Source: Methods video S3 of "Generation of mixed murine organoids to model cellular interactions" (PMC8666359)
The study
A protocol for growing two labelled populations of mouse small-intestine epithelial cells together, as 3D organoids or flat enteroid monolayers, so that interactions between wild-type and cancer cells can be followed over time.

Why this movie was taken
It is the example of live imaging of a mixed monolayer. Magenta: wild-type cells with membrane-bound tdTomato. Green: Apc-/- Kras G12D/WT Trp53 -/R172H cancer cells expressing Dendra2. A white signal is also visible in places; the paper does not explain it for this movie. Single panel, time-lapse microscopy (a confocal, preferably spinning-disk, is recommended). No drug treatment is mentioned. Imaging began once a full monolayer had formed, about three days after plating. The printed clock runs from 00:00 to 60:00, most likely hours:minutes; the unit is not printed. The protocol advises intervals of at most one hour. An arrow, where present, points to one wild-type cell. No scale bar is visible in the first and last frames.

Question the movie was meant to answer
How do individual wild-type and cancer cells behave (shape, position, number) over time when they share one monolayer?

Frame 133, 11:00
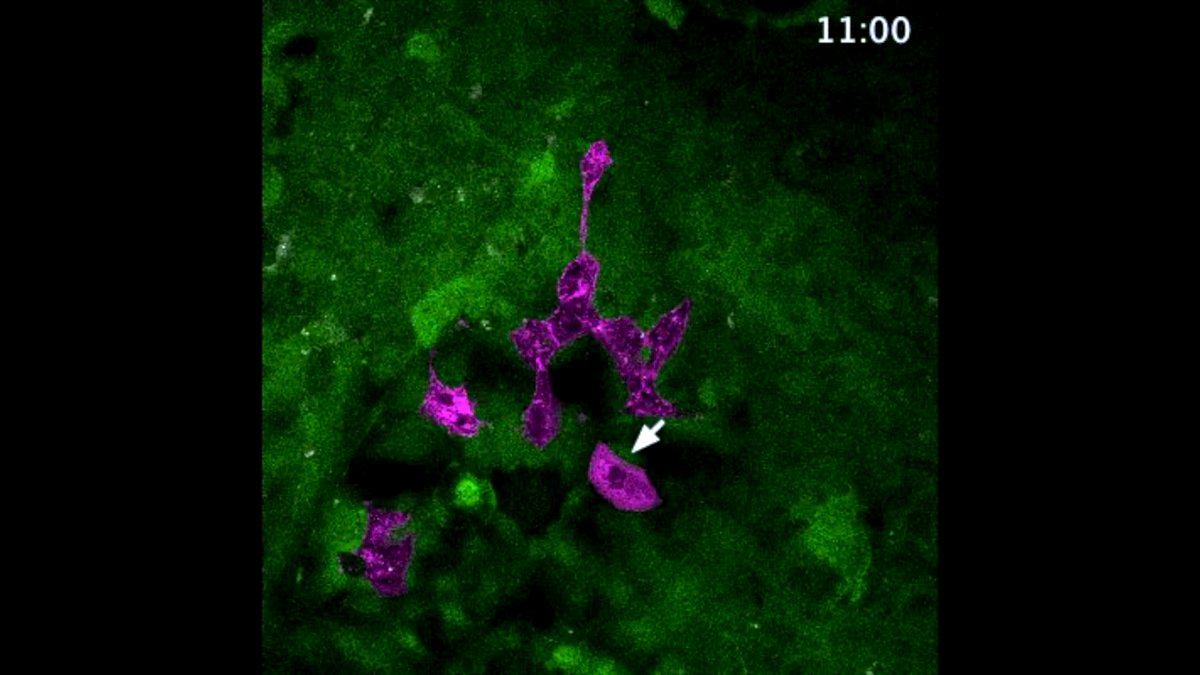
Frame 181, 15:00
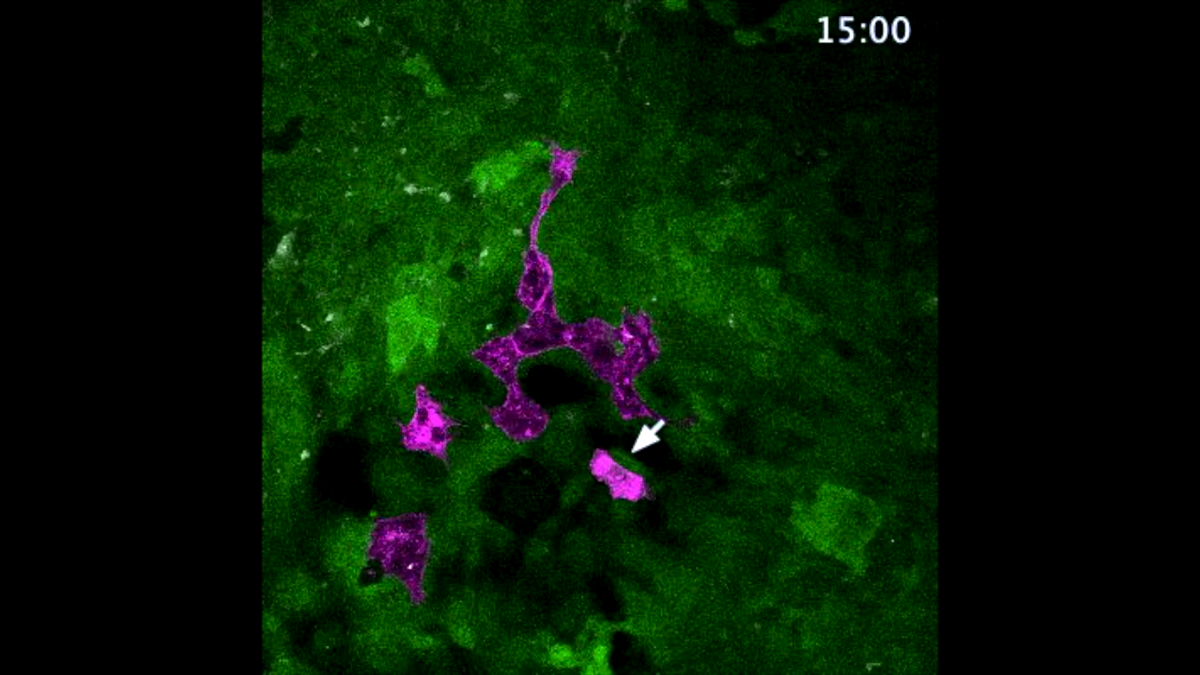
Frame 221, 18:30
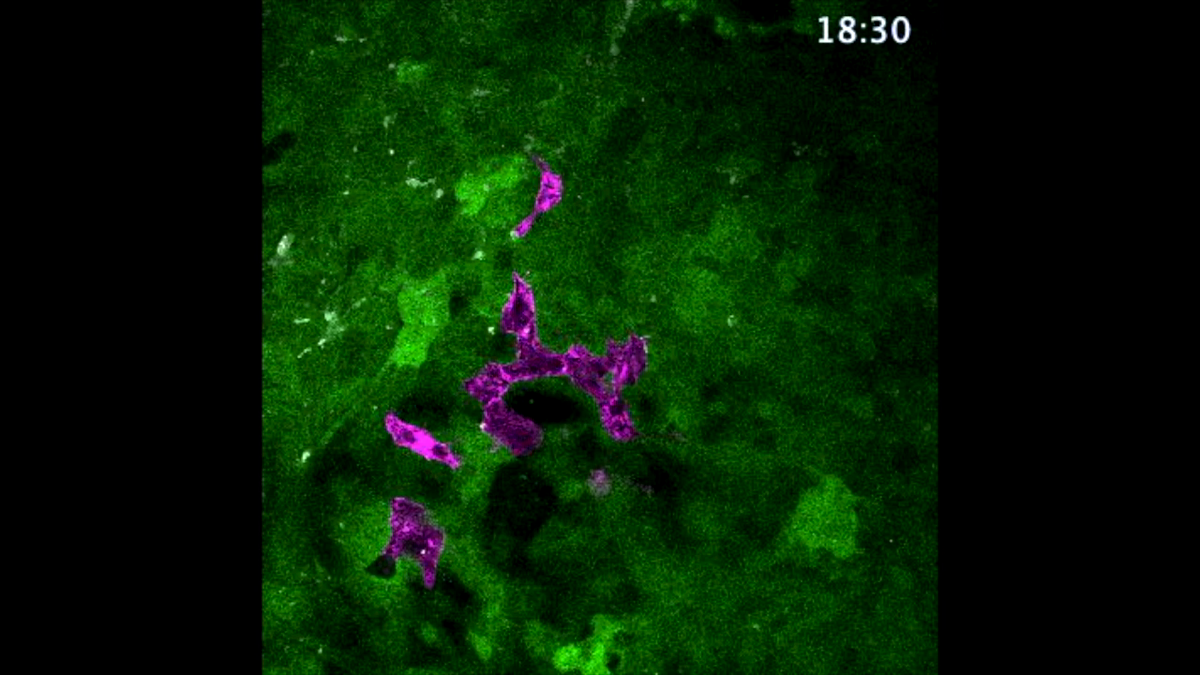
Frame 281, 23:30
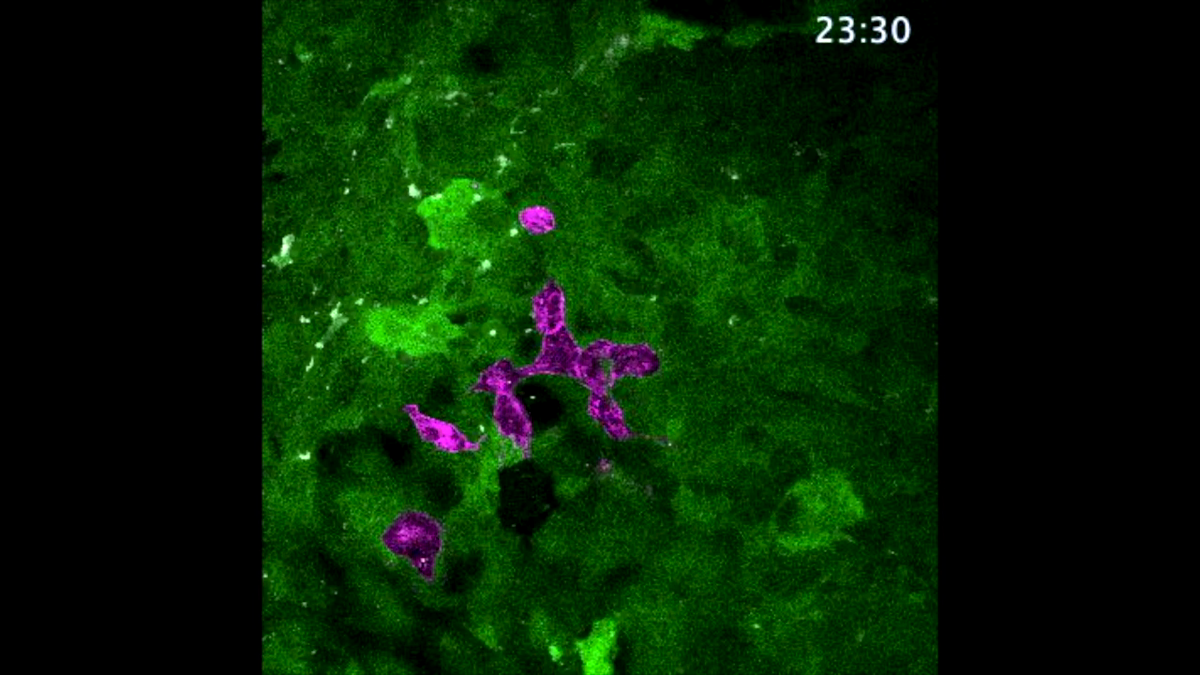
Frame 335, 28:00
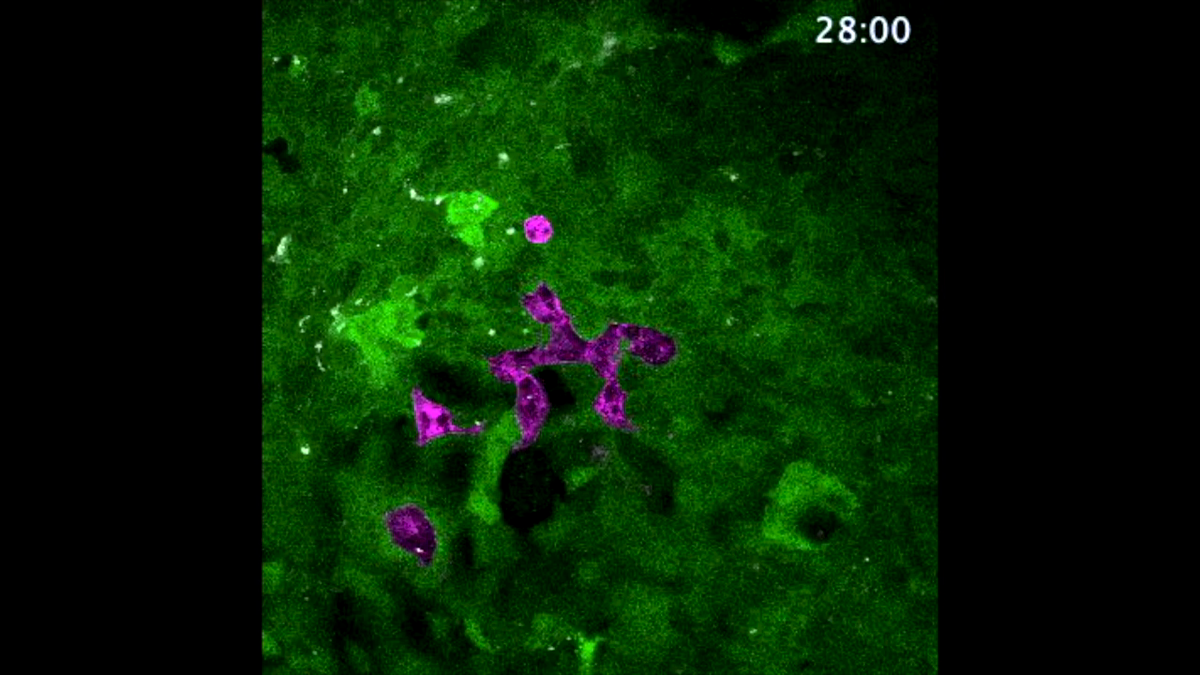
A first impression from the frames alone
Wild-type cells shrink in steps without visible loss and dim instead of brightening. Seen: visible wild-type area is roughly steady for about eight hours, then falls to about a quarter by the end, with only one clear loss. The group and isolated cell also become dimmer in membrane tdTomato. Known: a cell that contracts while keeping its membrane should concentrate a membrane reporter, as happens briefly in the retracting arm, the freed cell and the collapsing arrowed cell. Inference: long-term shrinkage with dimming suggests real loss of membrane or reporter (shedding, nibbling by neighbours, endocytosis and degradation, lower synthesis), or cells leaving the focal plane. Survivors losing substance before they die would be an unusual route to losing ground. Bleaching and the display threshold are serious alternatives, although Dendra2 does not fade in parallel and the freed cell stays relatively bright and keeps its size.

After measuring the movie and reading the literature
Normal cells shrink, then fade, beside cancer cells
In one movie, all three wild-type objects that could be followed from 8 to 60 hours shrank to about a quarter of their area or less among cancer cells, as the authors had already reported for such cultures, but their later fading cannot be read as loss of cell membrane.

Do wild-type gut cells among cancer cells lose substance before they die? The decisive tests (wild-type-only time-lapse, z-stacks, raw intensity, volume dye) are not available, so this movie cannot say. It can show that they lose area. Three of three objects followed from 8 to 59.5 h end at 15-25% of their starting area, even when the threshold follows their own brightness. That threshold is slightly biased: dimming a cell to 0.35x costs 17-32% of its area, far short of the loss seen. Cancer cells also close up to the new outlines, and the outlying patch's unlabelled gap shrinks with it; the gap measure was inconsistent for two bright cells. The fourth survivor, the freed cell, shrinks over 21-28 h and then holds its size.

Several details need correcting. The decline is almost continuous, steepest as the arrowed cell collapses. The eight-hour plateau depends on the threshold. The freed cell does not stay bright; all four survivors dim after 28 h, to 0.38-0.69 of their value. Earlier the label brightens as cells shrink, but the green field brightens more, so I no longer claim that membrane is concentrated then.

The cause of dimming is untested. The freed cell dims without shrinking, so dimming need not reflect shrinkage. Uniform bleaching does not fit the unequal rates. A late general focus shift is not supported by green texture, which is flat after about 20-28 h, though group outlines blur. Real loss of reporter remains possible: the group's summed signal falls faster than its area. I found no sustained magenta rise in adjacent cancer cells, but had no positive control for transfer. In the mixed organoid movie label also fades, while loose debris does not, which argues against plain bleaching there; that movie is rendered, partly saturated and not informative on single cells.

The shrinkage is known. The source says the arrowed cell shrinks and is lost; Figure 7 shows wild-type loss in mixed sheets and Figure 8E a fixed mixed sheet with caspase signal. The companion paper reports wild-type cells reduced in size and number, with area held in pure sheets. Compaction of losers is described in liver organoids, MDCK and stem cells.

My reading: already reported shrinkage of losers in one field, probably by compaction and elimination, plus late fading of undetermined origin.

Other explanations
(A) Real membrane or reporter loss before death. For: after 20 h the group's summed signal falls 1.29 to 0.24 million while area falls 10,441 to 3,220; unequal dimming; faint specks seen along the group's edge from about 42 h. Against: the freed cell dims at constant size; a test for magenta in nearby cancer cells and for specks found no sustained increase, although that test was not shown to detect a known transfer, so it is weak. About 25% as the main cause of dimming.
(B) Bleaching. For: 4 of 4 objects fade late. Against: unequal rates; early rise under the same imaging. Dendra2 and the static white puncta are not valid controls. In mmc2 wild-type label falls 183 to about 78 while loose debris stays around 73-115, which speaks against bleaching there; both are partly saturated and rendered. About 30%.
(C) Focus or height change within a section. For: group outlines blur late; green texture drops 0.167 to 0.119 between 12 and 20 h; outlying density stays flat as its area and total halve, 8-28 h. Against: green texture stable later and gradient per signal in the group gives no clear trend (18.1 to 14.0 to 16.7). About 30%.
(D) Shrinkage is a threshold artefact. Against: checks. Below 5%.
(E) Shrinkage is only unseen loss of whole cells inside the group. Against: the separately tracked isolated and outlying objects shrink too. Partial contributor for the group; not countable.
(F) Shrinkage is general culture decline, not competition. Untested in this movie; the companion paper reports maintained area in pure sheets. About 15%.

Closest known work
Nearest: PMC8278394 (opened): same group, same cells, enteroid monolayers; time-lapse shows wild-type cells 'reduced both in size and number when mixed with cancer cells' (Figure S1E, S1E'; Video S4), and surface held in pure but not mixed sheets. I could not see those supplementary items. Same: shrinkage. Left as new: only a per-object measurement and the uncontrolled late dimming, which is not discussed in the passages read. 
PMC11068562 (opened): cancer cells compact wild-type liver cells; other tissue, measured by nuclear spacing. 
PMC4848481 (opened): scribble-deficient MDCK losers are compacted and die; other cells and cause. 
PMC8443275 (opened): variant stem cells corral and compress wild-type cells before apoptosis. 
PMC6781437 and PMC13079925 (abstracts only): nibbling of neighbours; leads only.

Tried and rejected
Thresholds of 40 and above were rejected because they track brightness. Dendra2 and white puncta as bleaching controls were rejected: different fluorophore, or unknown origin with some at saturation. My earlier claim that cells brighten by concentrating membrane over 8-20 h was dropped: local green rises 1.76-fold against 1.27-fold for group magenta. A search for magenta spreading into neighbours found no sustained rise, without a positive control for transfer. The green-gap footprint was inconsistent for the isolated and freed cells. A suspected loss of a bright lobe from the outlying patch at 5-10 h looked like retraction instead. The script in a check failed on an index and was rerun in a check.

